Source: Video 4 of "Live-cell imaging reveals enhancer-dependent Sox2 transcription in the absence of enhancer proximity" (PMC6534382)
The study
The authors label the Sox2 promoter region and its enhancer, the Sox2 Control Region, in living mouse embryonic stem cells (129/Cast F1 hybrid). They follow the positions of the two sites and the transcription of Sox2 over time.

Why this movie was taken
It is an example from the description of Sox2 transcription in single cells. One Sox2 allele carries 24 MS2 stem loops in its 3' UTR. The grey signal is MS2 coat protein (tandem dimer with two tagRFP-T), which binds the loops in RNA, so transcription of the tagged gene can appear as a spot at the gene; coat protein also gives background fluorescence. The dashed yellow box is the region searched by the software, centred on the tracked promoter label (not shown). Red circles, when present, mark bursts called by the software; stronger colour means a brighter burst. Each frame is a maximum projection of a confocal stack (planes 0.3 µm apart). The printed clock runs from 0:00 to 29:00, taken as min:s; the frame interval is not stated for this movie. Scale bar 1 µm. No drug treatment is mentioned.

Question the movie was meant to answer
Does MS2 signal appear at the boxed Sox2 gene, and if so when, how often and how brightly?

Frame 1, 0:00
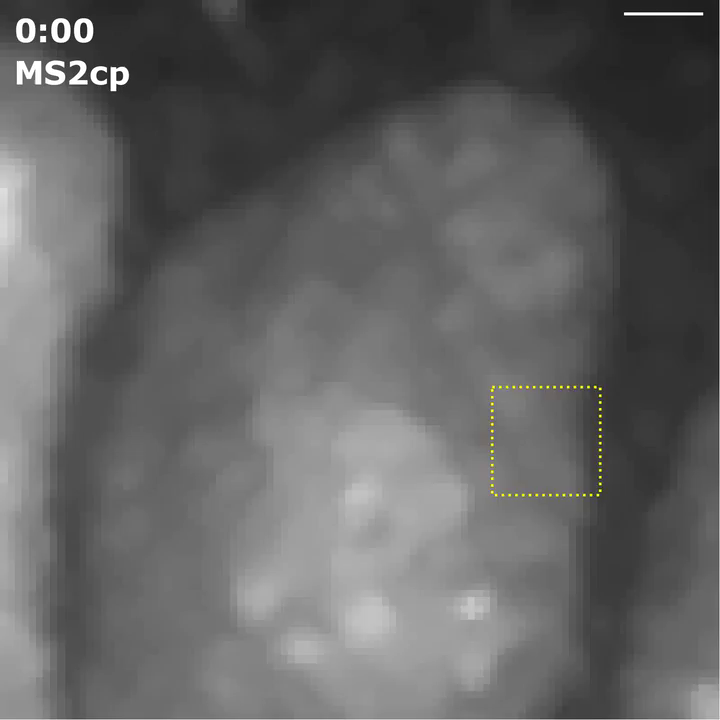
Sox2 encodes a transcription factor that mouse embryonic stem cells need to stay pluripotent, and in these cells its expression depends largely on the Sox2 Control Region, an enhancer roughly 100 kb away. Polymerases copying the tagged allele make RNA whose MS2 loops are bound by coat protein. Because the loops lie in the 3' UTR, a spot should appear only once polymerases near the end of this short gene, and it should fade as transcripts are released. In other work, many mammalian genes fire in bursts separated by long silences, so the experiment asks how often this single allele does so.

At 0:00 the tagged Sox2 allele shows no detectable transcription: the boxed region, near the nuclear edge in projection, holds only diffuse coat protein, with no distinct spot and no called burst. Weak or just-started transcription could still be hidden in that background.

The nucleus itself holds plenty of coat protein, so lack of reporter probably does not explain the silence. The protein is concentrated in a large central-to-lower domain with several bright foci, perhaps nucleolar accumulation or aggregates. These foci lie well away from the tracked promoter, so they are not evidence of Sox2 transcription. Neighbouring cells differ in coat-protein level.

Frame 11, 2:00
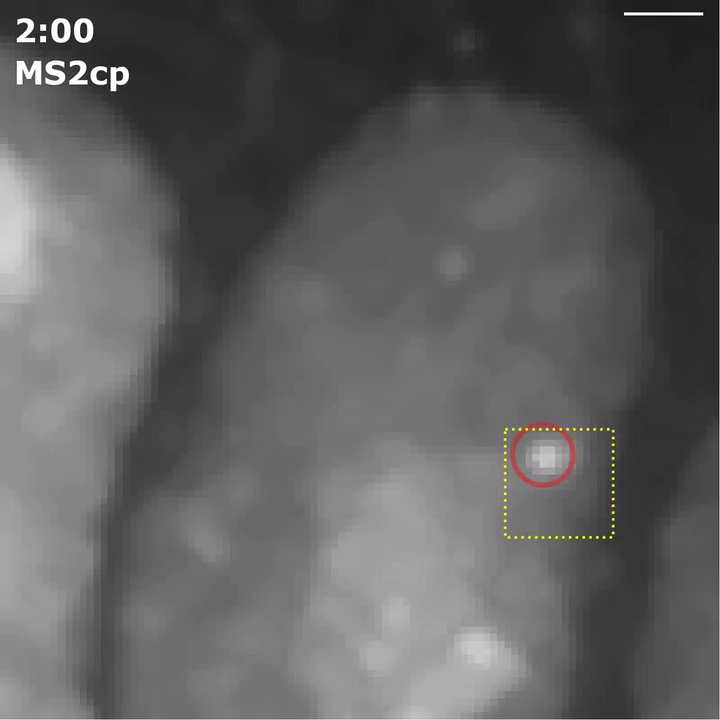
The tagged Sox2 allele has switched from undetectable to active transcription. Coat protein now forms a compact, bright spot beside the tracked promoter, and the software calls a burst. The allele stayed silent through the first minute, then a faint, uncalled focus appeared just before the clock reached 2:00. It brightened sharply by the next time point and has persisted since. This fast rise suggests several polymerases reached the MS2 loops close together, though one frame cannot count transcripts, and slow release of finished RNA could also prolong the spot. Initiation must have come somewhat earlier, because the loops lie at the gene's end.

The spot sits roughly 0.3–0.4 µm from the box centre in projection, farther than when first called. That could reflect chromatin motion, tracking error or RNA beginning to leave the gene.

The foci in the bright central domain rearranged or faded independently, and a weak focus elsewhere in the nucleus is not linked to Sox2. What the enhancer did cannot be seen here.

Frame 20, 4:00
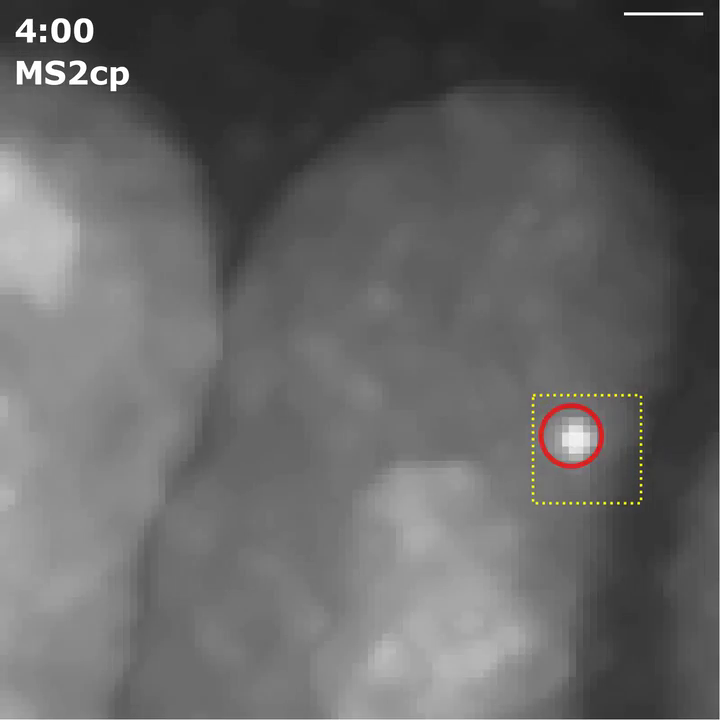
The tagged Sox2 allele settles into steady output for about two minutes and then steps up sharply. The coat-protein spot keeps nearly the same brightness from its first call at 2:00 into the 4:00 minute, varying by only a few per cent, and then gains about half again between two successive time points to reach its brightest yet. The software calls a burst at every time point; these come two per clock minute, so probably about 30 s apart.

Because finished RNA keeps leaving, a level spot probably means that new polymerases reached the MS2 loops about as fast as transcripts were released. The jump would then be an extra, closely spaced group of polymerases arriving before the earlier RNA had gone. That makes this a sustained active period with renewed initiation rather than one pulse slowly decaying. The surrounding nucleus does not brighten in step, so a general imaging change is unlikely.

The spot's distance from the tracked promoter varies between about 0.15 and 0.4 µm while it is bright and is about 0.2 µm now. It does not move steadily away, which weakens the earlier suggestion that RNA was leaving the gene and favours local chromatin motion or tracking error.

The nucleus has shifted and rounded against its neighbour, and its bright central domain has reshaped; neither change has an evident link to the spot's brightness.

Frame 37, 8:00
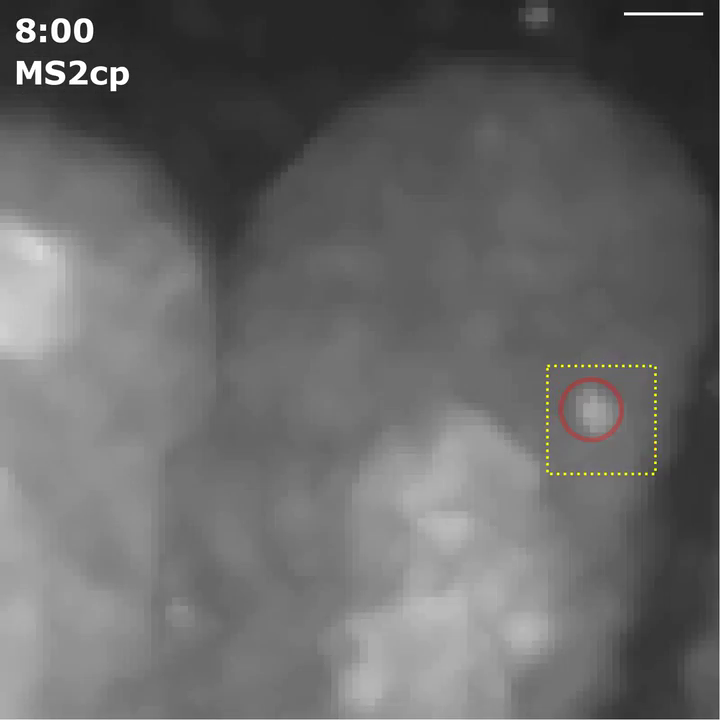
The tagged Sox2 allele transcribes in fits and starts, and by 8:00 its output has weakened. The coat-protein spot eases at about 5:00 and recovers to another peak in the 6:00 minute. By 7:00, one time point later, it has lost about two thirds of its signal. It regains most of this within the same clock minute and then falls stepwise, so that late in the 8:00 minute it is less than half as bright as the peak, but still called. Nuclear background does not follow these swings.

The fall at 7:00 suggests that much of the labelled RNA left the gene within about half a minute while few polymerases replaced it; the rebound then needs new polymerases at the loops. The software makes no call at 7:00, yet a compact focus remains at the gene, so the missing call does not show shutdown. The texture of the rest of the nucleus is unchanged, which argues against general defocus, but the dip is a single time point and a brief shift in the gene's own depth could exaggerate it.

The later stepwise fall may mean initiation is becoming sparser, but another resurgence remains possible. The spot stays about 0.15–0.35 µm from the tracked promoter as both move, without drifting steadily away, consistent with RNA still at the gene.

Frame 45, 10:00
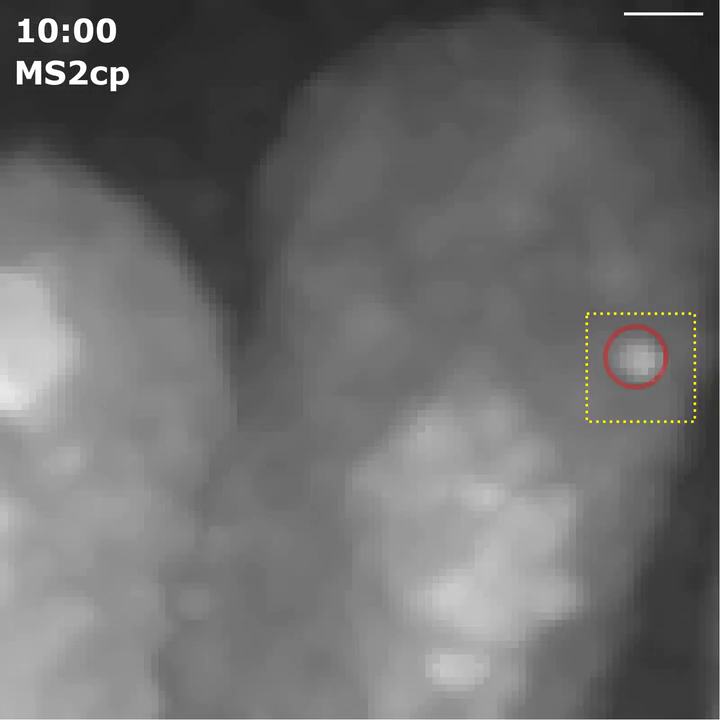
The tagged Sox2 allele goes through another dip and recovery and stays active, which argues against the steady decline I raised at 8:00. The coat-protein spot holds its level into 9:00, then drops by about a third within that clock minute to a faint, broad, uncalled focus. Early in the 10:00 minute it carries about the same total signal, but is compact again and is called. It then brightens to slightly above its level late in the 8:00 minute.

Coat-protein foci elsewhere in the nucleus stay distinct during the dip, so a general loss of focus is unlikely. Part of the labelled RNA probably left before more polymerases reached the loops. Since a broad spot goes uncalled while an equally strong compact one is called, the break in the calls is weak evidence for a break in transcription. These recurring dips fit small groups of polymerases within one long active period, though separate closely spaced bursts cannot be excluded.

The broad focus lies only about 0.2 µm from the tracked promoter. The compact weak spot that follows lies about 0.4 µm away, and the spot returns to about 0.1 µm as it brightens. The spot has been almost as far out while bright, so the displacement need not be departing RNA; chromatin motion or tracking error would do.

The nucleus shifts relative to its neighbour, carrying the gene with it.

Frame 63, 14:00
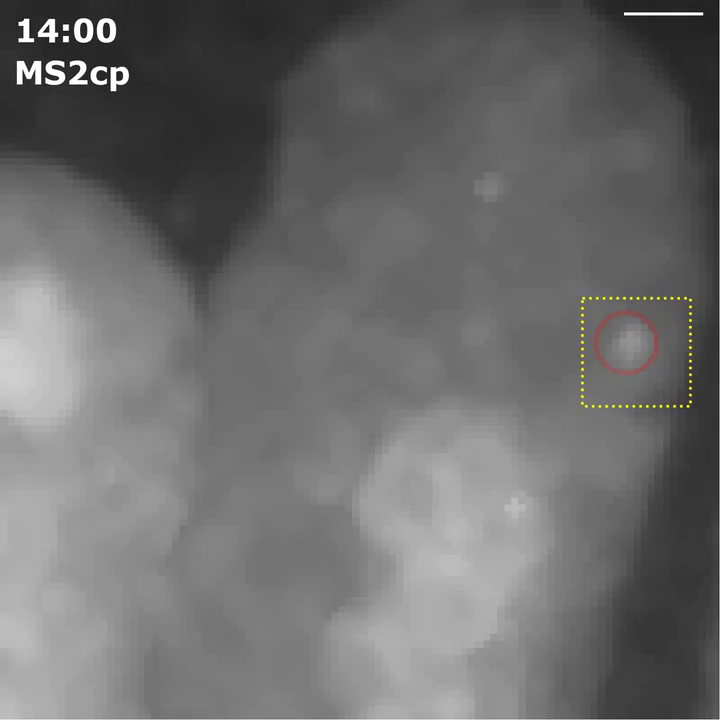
The tagged Sox2 allele stays on without a deep dip for about four minutes, fires one strong peak and then weakens abruptly. From late in the 10:00 minute to early in the 14:00 minute the coat-protein spot is compact and called at every time point, but it rises and falls by up to about half. Late in the 13:00 minute it nearly doubles in one time point, approaching the peaks of the 4:00 and 6:00 minutes. It then loses signal in two steps, and late in the 14:00 minute it is at about a third of that peak and only weakly called.

The persistent spot implies that new polymerases kept reaching the loops as finished RNA left. The peak at 13:00 probably marks another closely spaced group, and the fall over about a minute would follow as its transcripts were released with few replacements. The nuclear background stays level through the peak, so a change in overall brightness does not explain it.

A small sharp focus in the bright nuclear domain argues against general defocus at the low point, though the gene's own depth could matter; one low point cannot show shutdown. The spot remains about 0.1–0.2 µm from the tracked promoter.

Small foci also appear elsewhere in the nucleus. They could be released RNAs or coat-protein aggregates, and nothing links them to Sox2. The bright domain becomes smoother and more compact without an evident relation to the gene's output.

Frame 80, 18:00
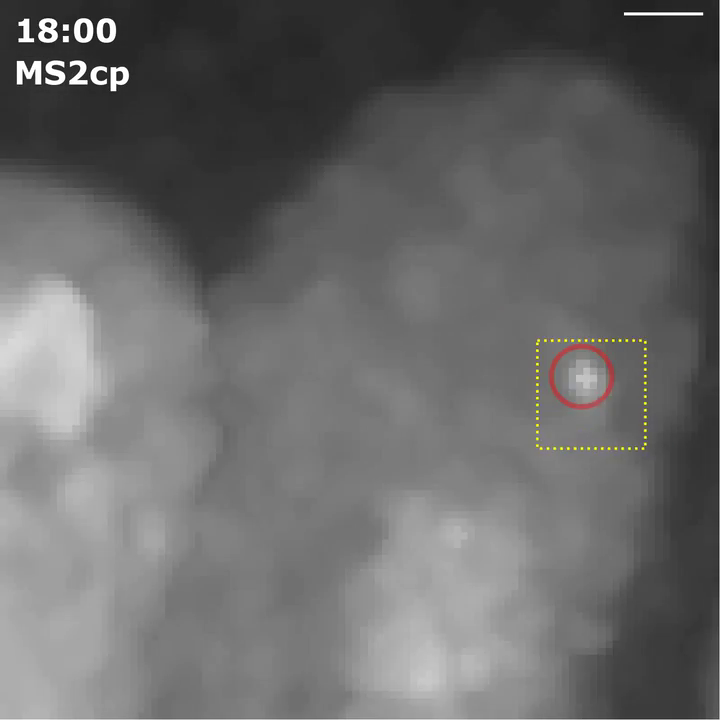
The tagged Sox2 allele runs through a weak stretch of about three minutes and then recovers, so the drop at 14:00 was not the end of its active period. The coat-protein spot stays dim but called at 15:00, picks up slightly early in the 16:00 minute and fades again. By early in the 17:00 minute it is a faint, elongated, uncalled focus, though little dimmer than the called spot just before. It becomes compact and slightly brighter late in that minute. Then it nearly doubles during the 18:00 minute, reaching about half the height of its highest earlier peaks.

The domain's foci, sharp late in the 17:00 minute, have softened by late in the 18:00 minute while the gene's spot brightens, so better focus alone is unlikely to explain the final rise. The persistent weak spot suggests that a few polymerases kept reaching the MS2 loops through the lull, and that a larger, closely spaced group followed. Whether initiation briefly stopped or merely thinned cannot be told.

The spot now lies about 0.25 µm from the tracked promoter, within the range seen before. The gene sits farther from the projected nuclear edge, probably because the nucleus shifted and changed shape; this does not show that repositioning caused the resurgence.

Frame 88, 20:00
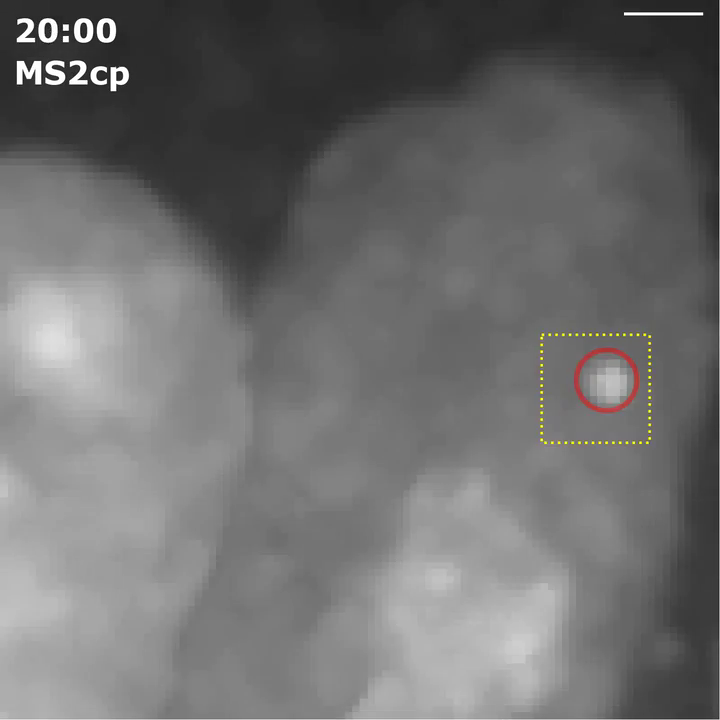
The tagged Sox2 allele builds on the recovery near 18:00 and sustains it, interrupted by one short dip. The coat-protein spot holds its level as the 19:00 minute begins and reaches its peak for this interval late in that minute. It has lost about half of this signal one time point later, early in the 20:00 minute, though it is still called, and then regains most of it within the same minute.

The sustained signal suggests that new polymerases kept reaching the MS2 loops as finished RNA left. The dip could be a brief gap in that supply, followed by another closely spaced group. Foci in the bright nuclear domain look slightly softer at the dip, but the gene's spot stays as narrow as before and the rest of the nucleus keeps its texture, so defocus is unlikely to explain a fall of this size. Like the dip at 7:00, it is a single time point.

The spot stays about 0.2–0.3 µm from the tracked promoter, but on a different side by 20:00, consistent with local chromatin motion or tracking error rather than RNA steadily departing.

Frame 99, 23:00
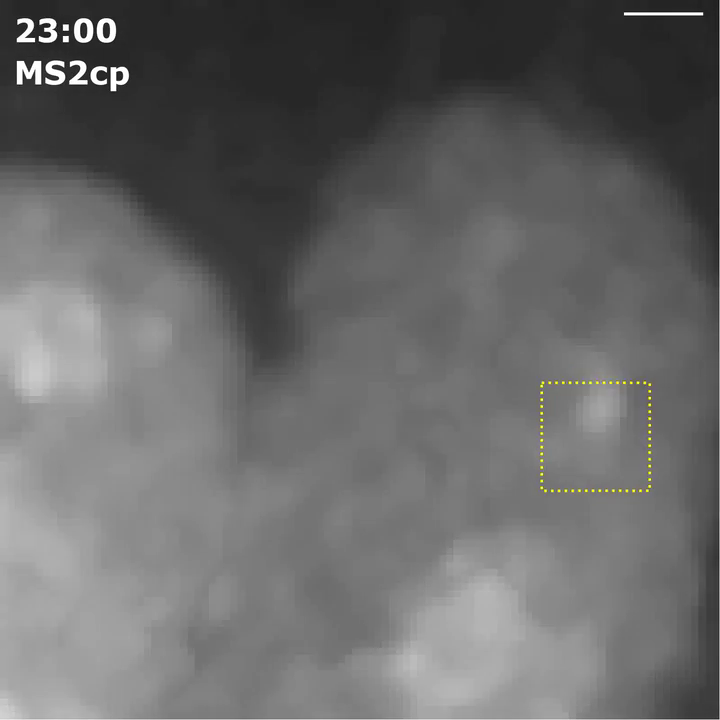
The tagged Sox2 allele winds down over about two and a half minutes, a more gradual decline than its earlier abrupt drops. The coat-protein spot weakens at each time point from 21:00 into the 22:00 minute, still called, and levels off at a little over half of its strength late in the 20:00 minute. At 23:00 it carries about the same total signal, but that signal is now stretched out, and the software no longer calls it.

Because several earlier drops of this size took about half a minute, this slope probably means that polymerases reached the MS2 loops ever more sparsely, although slow RNA release after a full stop could look similar. Nuclear background does not fall in step, so bleaching does not explain it, and a very sharp focus in the bright domain late in the 22:00 minute argues against general defocus. The stretching at 23:00 runs mainly along one direction, which defocus would not produce. Since the allele has recovered from similar lows, the active period may not be over.

The spot drifts from about 0.2 to 0.35 µm from the tracked promoter as it fades, and at 23:00 its elongated signal extends as a faint haze beyond the box. RNA leaving the gene fits this, but so do chromatin motion and tracking error, particularly as the nucleus is shifting and changing shape.

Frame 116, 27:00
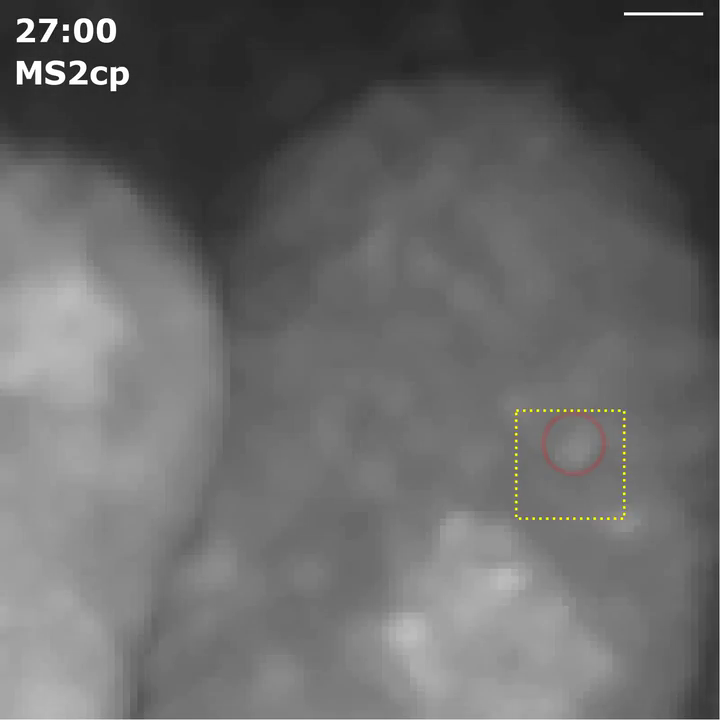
The tagged Sox2 allele falls silent for the first time since its activation near 2:00, then shows a weak, short restart. The stretched coat-protein focus is lost within the 23:00 minute, leaving slight haze at the box's upper edge, and at 24:00 the gene has no distinct spot. Foci in the neighbouring nucleus are sharp at 24:00, so general defocus is unlikely. Most labelled RNA had probably left with few or no polymerases replacing it, ending about 21 minutes of uneven activity.

A barely visible focus appears during the 25:00 minute and is faint and elongated early in the 26:00 minute. It becomes compact and is called late in that minute, about as strong as the dimmest called spots of the long active period. By 27:00 it has lost about half of this signal but is still called, about 0.25 µm from the tracked promoter. Sharp foci in the bright nuclear domain at 27:00 suggest the weakness is real. Its build-up and fade at the gene over several time points make a chance background fluctuation less likely, so perhaps a few polymerases reached the loops, although an RNA lingering nearby remains possible. Transient foci outside the box could be released RNA or aggregates, but nothing links them to Sox2.

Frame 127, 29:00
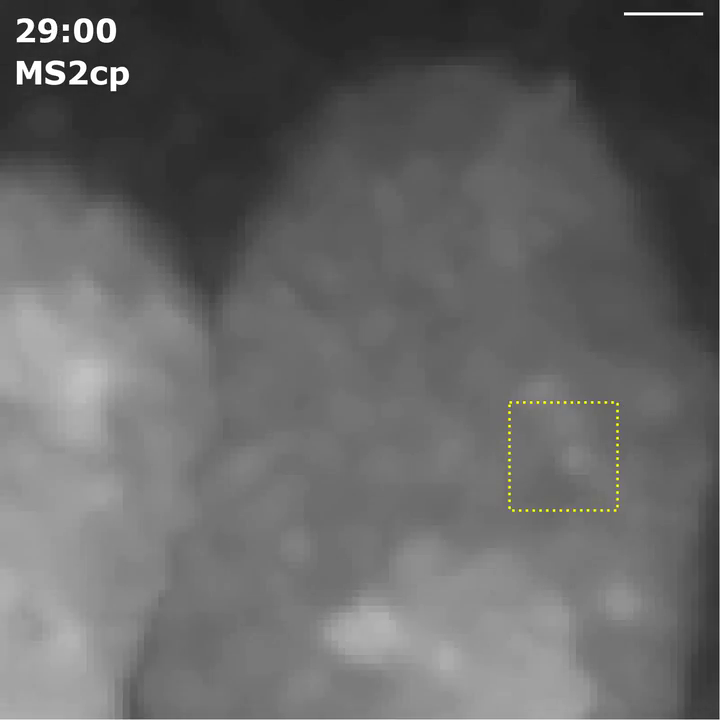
The tagged Sox2 allele does not build on its weak restart, which was already fading at 27:00. The called coat-protein focus is lost within that clock minute, and early in the 28:00 minute the gene shows no distinct spot. A focus in the bright nuclear domain is sharp then, so general defocus is unlikely; the restart probably involved only a few transcripts, although an RNA lingering near the gene remains possible.

A small focus appears late in the 28:00 minute and persists, faint and uncalled, to 29:00, roughly 0.2 µm from the tracked promoter. Its persistence makes single-frame noise less likely, and a few polymerases may have reached the loops. However, similar foci lie just above the box and beside the bright domain, so drifting RNA or aggregates could explain it.

The movie thus shows one uneven active period of about 21 minutes, then about six minutes of little or no output. Whether strong transcription would resume, and what the enhancer was doing, cannot be told here.

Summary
Polymerases copying the tagged Sox2 allele make RNA whose MS2 loops bind coat protein. The spot at the gene therefore reflects RNA that has been copied as far as the loops but has not yet left. The allele showed no detectable transcription at 0:00, and a bright spot formed near 2:00. Output then stayed on but uneven for about 21 minutes. It was level for about two minutes, peaked in the 4:00 and 6:00 minutes, and dipped sharply but briefly at 7:00. It dipped again around the turn from 9:00 to 10:00, fluctuated until another strong peak in the 13:00 minute, and was weak from late in the 14:00 minute into the 17:00 minute. It recovered to a lower peak in the 19:00 minute. After a brief dip at 20:00 it declined in steps to a stretched, uncalled focus at 23:00. No distinct spot remained at 24:00. A weak restart, called late in the 26:00 minute and at 27:00, did not last, and a faint, uncalled focus was present at 29:00. Nuclear background stayed roughly level throughout, so bleaching does not explain these changes. Probably small groups of polymerases reached the loops repeatedly, and the dips came when finished RNA left faster than it was replaced. The enhancer cannot be seen here, so its part in these changes is unknown.

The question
The movie answers this partly. MS2 signal clearly appears at the boxed gene: the software calls it at 41 of 60 time points, which are probably about 30 s apart. How often depends on the definition. The calls form four runs between 2:00 and the 22:00 minute, plus a weak one of two time points at 26:00–27:00. However, the gaps between the first four runs (at 7:00, late in the 9:00 minute and at 17:00) are single time points at which a focus is still visible, and at 7:00 it is stronger than many called spots. I therefore count one main active period of about 21 minutes and one doubtful weak one. Brightness varies from barely above background to similar strong peaks in the 4:00, 6:00 and 13:00 minutes, with a later peak about a quarter lower in the 19:00 minute; without calibration it cannot be converted to RNA number. One allele over 29 minutes cannot give a typical burst frequency, because hardly any of the silence before activation was recorded and the later silence may be incomplete. Another example cell of the study (Video 3) shows shorter runs of calls separated by minutes without calls, so this cell need not be typical.

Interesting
1. Output fluctuates over minutes within a much longer active period. This could mean that initiation comes in small groups nested within a longer permissive state, as reported for the POLR2A promoter, which stayed active for about 30 minutes while firing several groups of polymerases (PMC4974459). I am moderately confident in the fluctuations, less so in the mechanism, since several dips are single time points. Faster imaging with different RNA loops at the 5′ and 3′ ends, across many alleles, would separate initiation from RNA release.

2. The spot lies about 0.1–0.4 µm from the tracked promoter, and it is as far out at some bright time points (2:00 and 3:00 minutes) as at weak ones (early in the 10:00 minute and at 23:00). Distance therefore does not simply report departing RNA; chromatin motion or tracking error may dominate. Only the stretched signal at 23:00, just before the spot is lost, particularly suggests RNA leaving. Confidence is low. Registered three-dimensional two-colour tracking, with an elongation inhibitor to follow RNA run-off, would test it.

3. Coat protein gathers in a bright nuclear domain whose foci rearrange without evident relation to Sox2 output. This may be nucleolar accumulation or aggregation. The accumulation is clear, its identity is not. A nucleolar marker and cells lacking MS2 loops would help; RNA FISH could identify the small foci elsewhere.

